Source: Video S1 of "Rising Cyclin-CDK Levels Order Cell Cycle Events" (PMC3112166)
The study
The authors set the level of the mitotic cyclin Clb2 in single budding yeast cells (Saccharomyces cerevisiae) and ask how mitotic events, including the pattern of bud growth, depend on it. In the experimental strain (clb1,3,4Δ GALL:CLB2), Clb2 is the only mitotic cyclin and is made in response to the hormone deoxycorticosterone (DOC).

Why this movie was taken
It is the no-induction case. DOC was washed out, so the cell is depleted of Clb2 and arrested before mitosis, and no new Clb2 pulse was given. Spa2-GFP (shown green) marks the polarisome, a component that localises to the bud tip during polarised growth. Grey is phase contrast. The matching figure describes overlays of phase contrast and a fluorescence composite of three z-planes 0.5 µm apart; the movie is probably made the same way. Single panel, one frame every 3 min, 63 frames (about 186 min). No clock or scale bar is given, and the time between washout and the first frame is not stated for this movie.

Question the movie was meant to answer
Without mitotic cyclin induction, where is Spa2 over time, and how does bud growth behave?

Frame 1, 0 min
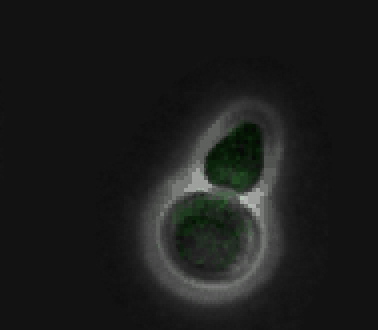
This budding yeast is a round mother joined through a narrow neck to a tapered, pear-shaped bud. A bud normally grows first at its tip: G1 cyclin-Cdk1 and Cdc42 organise the polarisome, which includes Spa2 and the formin Bni1, and Bni1 assembles actin cables that carry secretory vesicles to that spot. In wild-type cells, mitotic cyclin-Cdk1 later turns tip growth into growth over the whole bud surface, and Spa2 moves to the neck around cytokinesis. Here Clb2 is the only mitotic cyclin, and washing out DOC has removed its supply, so the movie asks whether polarity and bud growth persist, fade or change site when that signal never comes.

At the start, the cell already has a sizeable bud, as expected for an arrest before mitosis in which budding does not need mitotic cyclin. The bud's taper suggests that its recent growth was directed toward the tip. Yet Spa2-GFP forms no clear cap there; it is weak and diffuse in both compartments, slightly stronger in the bud's base and near the neck. The polarisome may be between episodes of assembly, too faint to detect, or outside the three focal planes. That basal signal could be cytoplasmic protein, so one frame cannot establish recruitment to the neck.

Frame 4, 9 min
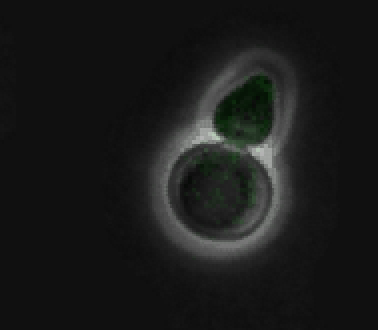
The arrested cell holds its polarity machinery in a dispersed state, and the bud hardly grows: its body keeps nearly the same length and taper over 9 min, while the changing bright rim around the cell reflects focus. Spa2-GFP still builds no stable cap at the tip. A faint hint of signal there at 6 min is no stronger than the noise, so it does not show polarisome assembly.

The stronger signal in the bud's base fades and shifts from frame to frame, which favours loosely distributed cytoplasmic protein, probably shaped by organelles that exclude it, over a fixed basal scaffold. A weak signal does recur at the neck, but cytoplasm passing through the neck could account for it. Nine minutes is short for bud growth, so slow growth, or a pause between episodes of polarisation, remains possible.

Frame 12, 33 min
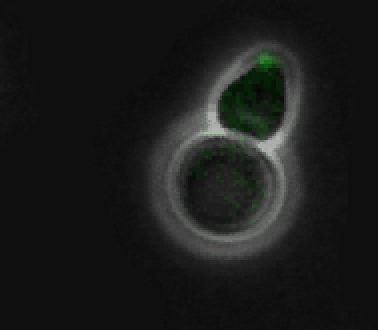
The arrested cell has now rebuilt a polarisome at its bud tip, without any mitotic cyclin pulse. Spa2-GFP shows no cap through 27 min, gathers faintly at the apex by 30 min and forms a compact, brighter cap by 33 min, so assembly took about 6 min. That speed suits recruitment of existing Spa2 from the cytoplasm, probably through Cdc42 positive feedback, to the tip the bud's taper already pointed to. The dispersed state I described earlier was therefore temporary, which favours a pause between episodes of polarisation. A focus shift could exaggerate the onset, but focus also varied earlier without revealing a cap.

The bud did not wait for the cap to grow. Between 9 and 33 min its outline gains about 18% in area, widening by about 12% and lengthening by roughly 6%, while the mother's rim stays the same size. About three quarters of that gain comes by 27 min, before any cap is visible. Membrane and wall are therefore probably being added broadly over the bud, even without Clb2 induction. If Bni1 is recruited with Spa2, it would now aim actin cables and secretion at the apex, predicting more focused growth there. The neck signal stays weak, with no sign of the relocation expected at cytokinesis.

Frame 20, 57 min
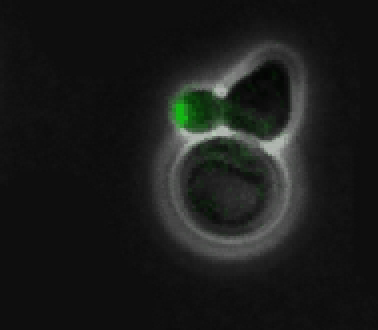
The arrested cell has moved its polarity site and started a second bud from the side of the first, near its base, with no mitotic cyclin pulse. The apical Spa2 cap is gone by 36 min. A new patch is already strong on the bud's flank at 39 min, bulges outward by 48 min, and leads a rounded outgrowth with a narrow neck by 57 min. My prediction of focused apical growth failed: once the flank patch forms, the first bud stops enlarging.

One dominant patch at a time fits competition for a limited polarity pool, with Cdc42 winning at a new site. Spa2 fading in the old bud as it concentrates in the new one supports redistribution, but the cell's total signal roughly doubles from 36 to 57 min, so new synthesis probably adds to it. In mutants lacking all six B-type cyclins, transcripts of the G1 cyclin gene CLN2 keep oscillating [PMC4180952]. Renewed G1 cyclin activity is therefore a plausible driver here, although this strain's genotype does not show loss of the S-phase cyclins. If cytokinesis had already separated the first bud, this would be ordinary daughter budding; the movie cannot show whether their cytoplasm is continuous.

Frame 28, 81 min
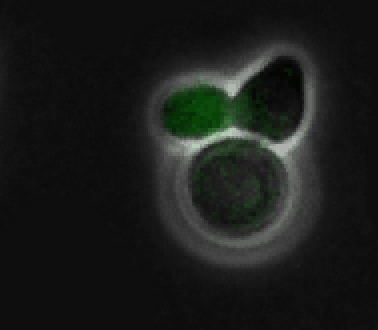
The arrested cell has ended the second bud's episode of tip growth by dismantling its polarisome, again with no Clb2 pulse. Spa2-GFP still forms a strong apical cap at 60 min, collapses by 63 min, recovers weakly at 66 min, and from about 69 min is spread through the bud; a focus change could contribute to that flicker. The bud lengthens from round to oval mainly while the cap persists. After 66 min its length no longer increases, yet it widens by about 14% by 81 min, as expected if Bni1-guided secretion loses its focus and growth spreads over the bud. The first bud, static while the new bud was capped, also swells again from 60 to 81 min. Without mitotic cyclin induction, then, polarisation here is transient, not locked on, and some less directed growth follows it. A G1 cyclin-Cdk1 episode running down is a plausible cause, though residual Clb2 cannot be excluded.

The released Spa2 stays concentrated in the second bud, with a fainter signal grading through its neck into the first bud. This suggests that these two share cytoplasm and that Spa2 passes slowly, perhaps held by weak binding; vacuoles excluding it from older compartments could add to the contrast. No distinct neck band forms, so nothing indicates cytokinesis.

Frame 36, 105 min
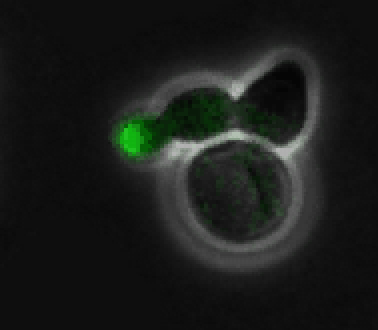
The arrested cell has begun another polarity episode, again without a Clb2 pulse. Spa2-GFP is still dispersed at 84 min, gives a faint hint at 87 min at the second bud's distal end, slightly off its long axis, forms a compact patch there by 90 min, and by 96 min has strengthened as the wall bulges. By 105 min it caps a narrower outgrowth, while the mother and first bud barely change. The cap staying at the advancing tip fits Bni1-guided secretion there.

As the cap grows, diffuse Spa2 in the second bud falls by more than half, again supporting recruitment from a local pool. The cell's total signal still rises by about 30% from 84 to 105 min, so new protein probably adds to it. The retained pool may also favour polarising in the youngest compartment.

This compact patch appears about 51 min after the one that began the second bud, consistent with recurrent G1 cyclin-Cdk1 activity, though one such interval cannot establish an oscillator. The outgrowth is narrower than its parent, but its base is still broad, so it may be a third bud or renewed tip growth of the second. No distinct Spa2 neck band suggests cytokinesis.

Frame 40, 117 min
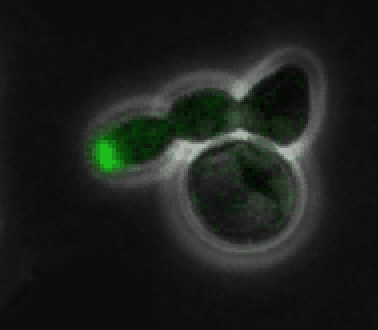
The arrested cell is sustaining tip growth in its newest outgrowth, still without a Clb2 pulse. Spa2-GFP rides the advancing apex throughout while the outgrowth elongates by roughly a quarter of the mother's diameter in 12 min, and the mother and older buds scarcely change. That localised expansion fits Bni1-guided actin cables delivering membrane and wall-building enzymes to the apex. The cap's dimming at 114 min reverses by 117 min, so it is more likely a focus change or brief fluctuation than disassembly.

The outgrowth has broadened beyond its base, leaving a clear waist, which now favours a third bud over renewed growth of the second; without a septin marker, a true bud neck remains an inference. Diffuse Spa2 extends across this waist without a neck band, consistent with shared cytoplasm and no cytokinesis here. This cap has lasted about 27 min, similar to the second bud's. If episodes are timed alike, it should soon disperse.

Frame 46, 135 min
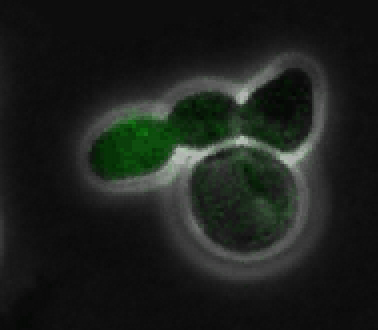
The arrested cell has ended its third polarity episode on its own, as predicted, by dispersing the polarisome into the third bud. The Spa2-GFP cap collapses between 117 and 120 min, leaves only a weak apical bias by 123 min, and is gone by 126 min. Signal throughout that bud rises as the cap fades, while the cell's total hardly changes, which favours release of intact Spa2 over its destruction. The cap lasted roughly 30 min, close to the second bud's, so Clb2 induction is not needed to end tip growth. Falling G1 cyclin-Cdk1 activity is still a plausible cause.

The bud then stops lengthening but keeps growing in girth: between 120 and 135 min it widens by about 15% at constant length. As after the second bud's episode, loss of the cap is followed by slower growth over the sides, as expected if secretion loses its apical focus. Released Spa2 remains mostly on the bud's side of the waist, which supports restricted exchange with the second bud, and no neck band forms.

From 129 min the signal leans toward the bud's base and flank, but the small flank spot at 135 min is not yet a distinct patch. If the roughly 50-min spacing holds, another should form soon.

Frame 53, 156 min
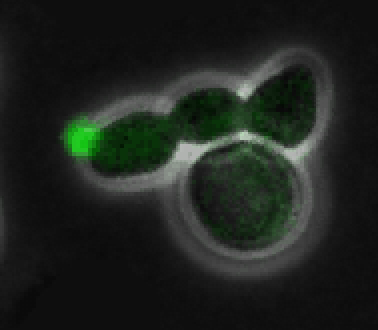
The arrested cell has started a fourth polarity episode, still without a Clb2 pulse, again at the distal end of its youngest bud and off that bud's long axis. The flank spot at 135 min came to nothing: Spa2-GFP stays spread through the third bud until 144 min, with at most a slight distal bias, then forms a bright compact cap by 147 min. Diffuse signal in that bud drops as the cap strengthens, which again supports rapid recruitment from the retained pool, probably through Cdc42 feedback.

The third bud's slow widening continues until about 147-150 min and then levels off as the new cap takes over. By 153–156 min the cap has moved beyond the old bud outline, so local outgrowth has probably begun, while older compartments barely change. It is too early to tell a fourth bud from renewed tip growth.

The cap first appears 57 min after the last, a little later than my 50-min estimate. Recurrent G1 cyclin activity remains plausible, but the timing is not strictly regular. No lasting Spa2 neck band appears.

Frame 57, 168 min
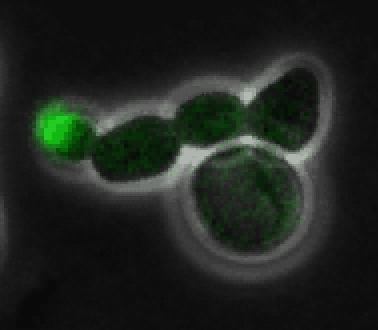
The arrested cell has built a fourth bud, which settles the earlier doubt: this is a new bud, not renewed tip growth of the third. By 162–165 min a narrow constriction separates the outgrowth from the third bud, and by 168 min the bud is about half the mother's diameter, all without a Clb2 pulse. The Spa2-GFP cap stays on the advancing distal side while the base left behind dims, and the third bud and older compartments keep their size. This fits Bni1-guided secretion confining new surface to one site.

The cap also widens as the bud grows, perhaps because the polarity zone spreads over a larger apex, although glare from the bright signal exaggerates its extent. Diffuse Spa2 in the third bud falls further, suggesting that the cap still draws on that pool through an open neck. No Spa2 band marks this neck, so cytokinesis is not indicated. If this episode also lasts about 30 min, the cap should disperse near 180 min.

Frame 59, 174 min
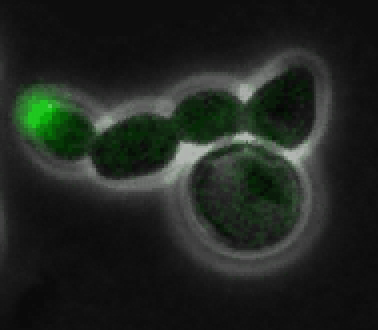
The arrested cell is still growing its fourth bud from the tip, stretching it from nearly round to oval without a Clb2 pulse. In 6 min the bud lengthens by about a sixth of the mother's diameter without clearly broadening, while its neck stays narrow and the older compartments keep their size. That bias toward length is the shape expected when the switch to growth over the whole bud surface has not occurred. The Spa2-GFP cap moves forward with the apex and the flanks behind it dim, so the polarity site is probably renewed continually at the front, with Bni1-guided secretion feeding the same spot.

The rate is similar to the third bud's when its cap was strong, close to 3% of the mother's diameter per minute, so tip growth has not weakened over successive episodes. Diffuse Spa2 in the third bud no longer clearly falls, suggesting that recruitment from it has nearly levelled off. The cap is now about 27 min old and shows no convincing loss, although its centre is bright enough to saturate the display and could hide a small decline. My prediction of dispersal near 180 min remains untested.

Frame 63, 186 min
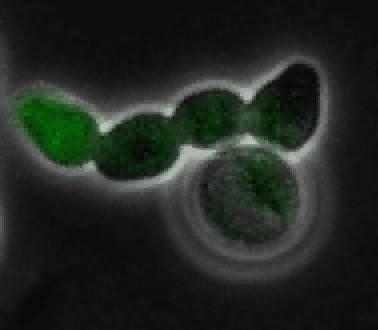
The arrested cell has ended its fourth polarity episode close to the predicted time, again without a Clb2 pulse. Spa2-GFP leaves the cap in two phases: between 174 and 180 min the cap contracts to a smaller apical patch while the rest of the bud brightens slightly, then it collapses by 183 min and is evenly dispersed by 186 min. The bud brightens as the cap goes while the cell's total stays nearly constant, which again favours release over destruction. The bud advances slightly at its tip until about 180 min, then stops lengthening and looks a little broader, though focus shifts too. The second and third buds also widened after losing their caps.

Released Spa2 fills the fourth bud, with only a faint signal through its neck, so exchange stays open but restricted. No neck band suggests cytokinesis.

In this cell, then, tip growth without mitotic cyclin induction is episodic: the last three caps first appeared at 39, 90 and 147 min, each lasted about 27–36 min, and each built a bud on the youngest compartment. Recurrent G1 cyclin-Cdk1 activity remains a plausible driver, but was not measured here.

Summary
In budding yeast, the polarisome (including Spa2 and Bni1) normally focuses secretion at the bud tip until mitotic cyclin-Cdk1 switches growth to the whole bud surface. This Clb2-depleted cell, given no new pulse, instead ran repeated episodes of polarity. Spa2-GFP was dispersed until 27 min, then formed a brief cap at the first bud's tip (30–33 min) that was gone by 36 min. A new patch on that bud's flank at 39 min built a second bud, and its cap had dispersed by about 69 min. Further caps formed at 90 and 147 min, each at the distal end of the youngest bud. They built a third and a fourth bud and dispersed by 126 and 183–186 min. Each new bud lengthened while capped and then stopped lengthening. Between caps, growth was slower and broader: the first bud swelled before 36 min and again from 60 to about 84 min, and the second and third buds widened by roughly 15% at constant length. Diffuse Spa2 fell as caps formed and rose as they dissolved, with little change in the total during each dispersal, so the fast switches are mainly redistribution. The total signal rose several-fold over the movie, so Spa2 probably also kept being made. Recurrent G1 cyclin-Cdk1 activity is a plausible driver: CLN2 transcripts keep oscillating in mutants lacking all six B-type cyclins [PMC4180952].

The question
Without Clb2 induction, Spa2 alternates between a cap at a growing tip and a dispersed state. Bud growth alternates with it: fast and tip-directed while a cap exists, slow and mainly widening when Spa2 is dispersed. Tip growth moves to a new bud instead of continuing in one. The frames at 57, 117 and 156 min show caps at successive growth sites, and 186 min shows the dispersed state and the resulting chain. No lasting Spa2 neck band appears.

The movie answers clearly for this cell, but only partly in general. It shows one cell, has no induced control and does not measure Clb2. It shows that a Clb2 pulse is not needed to disperse Spa2 or for some broad widening, not what such a pulse would do.

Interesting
1. Dispersed Spa2 stays concentrated in the newest bud, with little beyond the neck (81, 186 min). The neck may slow exchange, or Spa2 may bind weakly within the bud; vacuoles could add to the contrast. I am fairly sure of the retention but not its cause. Photobleaching one compartment, alongside free fluorescent protein and a septin marker, would test this.

2. Every new bud arises on the youngest compartment, the later two at its distal end. The retained polarity pool or cortical landmarks could bias the site. The pattern is clear, but only in three events. Deleting *BUD8* or *RSR1* (*BUD1*), and imaging Cdc42-GTP, would separate these ideas.

3. The last three caps start 51 and then 57 min apart and last roughly 27–36 min, while the first tip cap lasts only minutes. This may reflect an oscillator that does not need Clb2 pulses, with the first cap an aborted attempt. I am moderately sure of the recurrence but not of an oscillator. Following many cells with G1 cyclin and Clb2 reporters would test it.

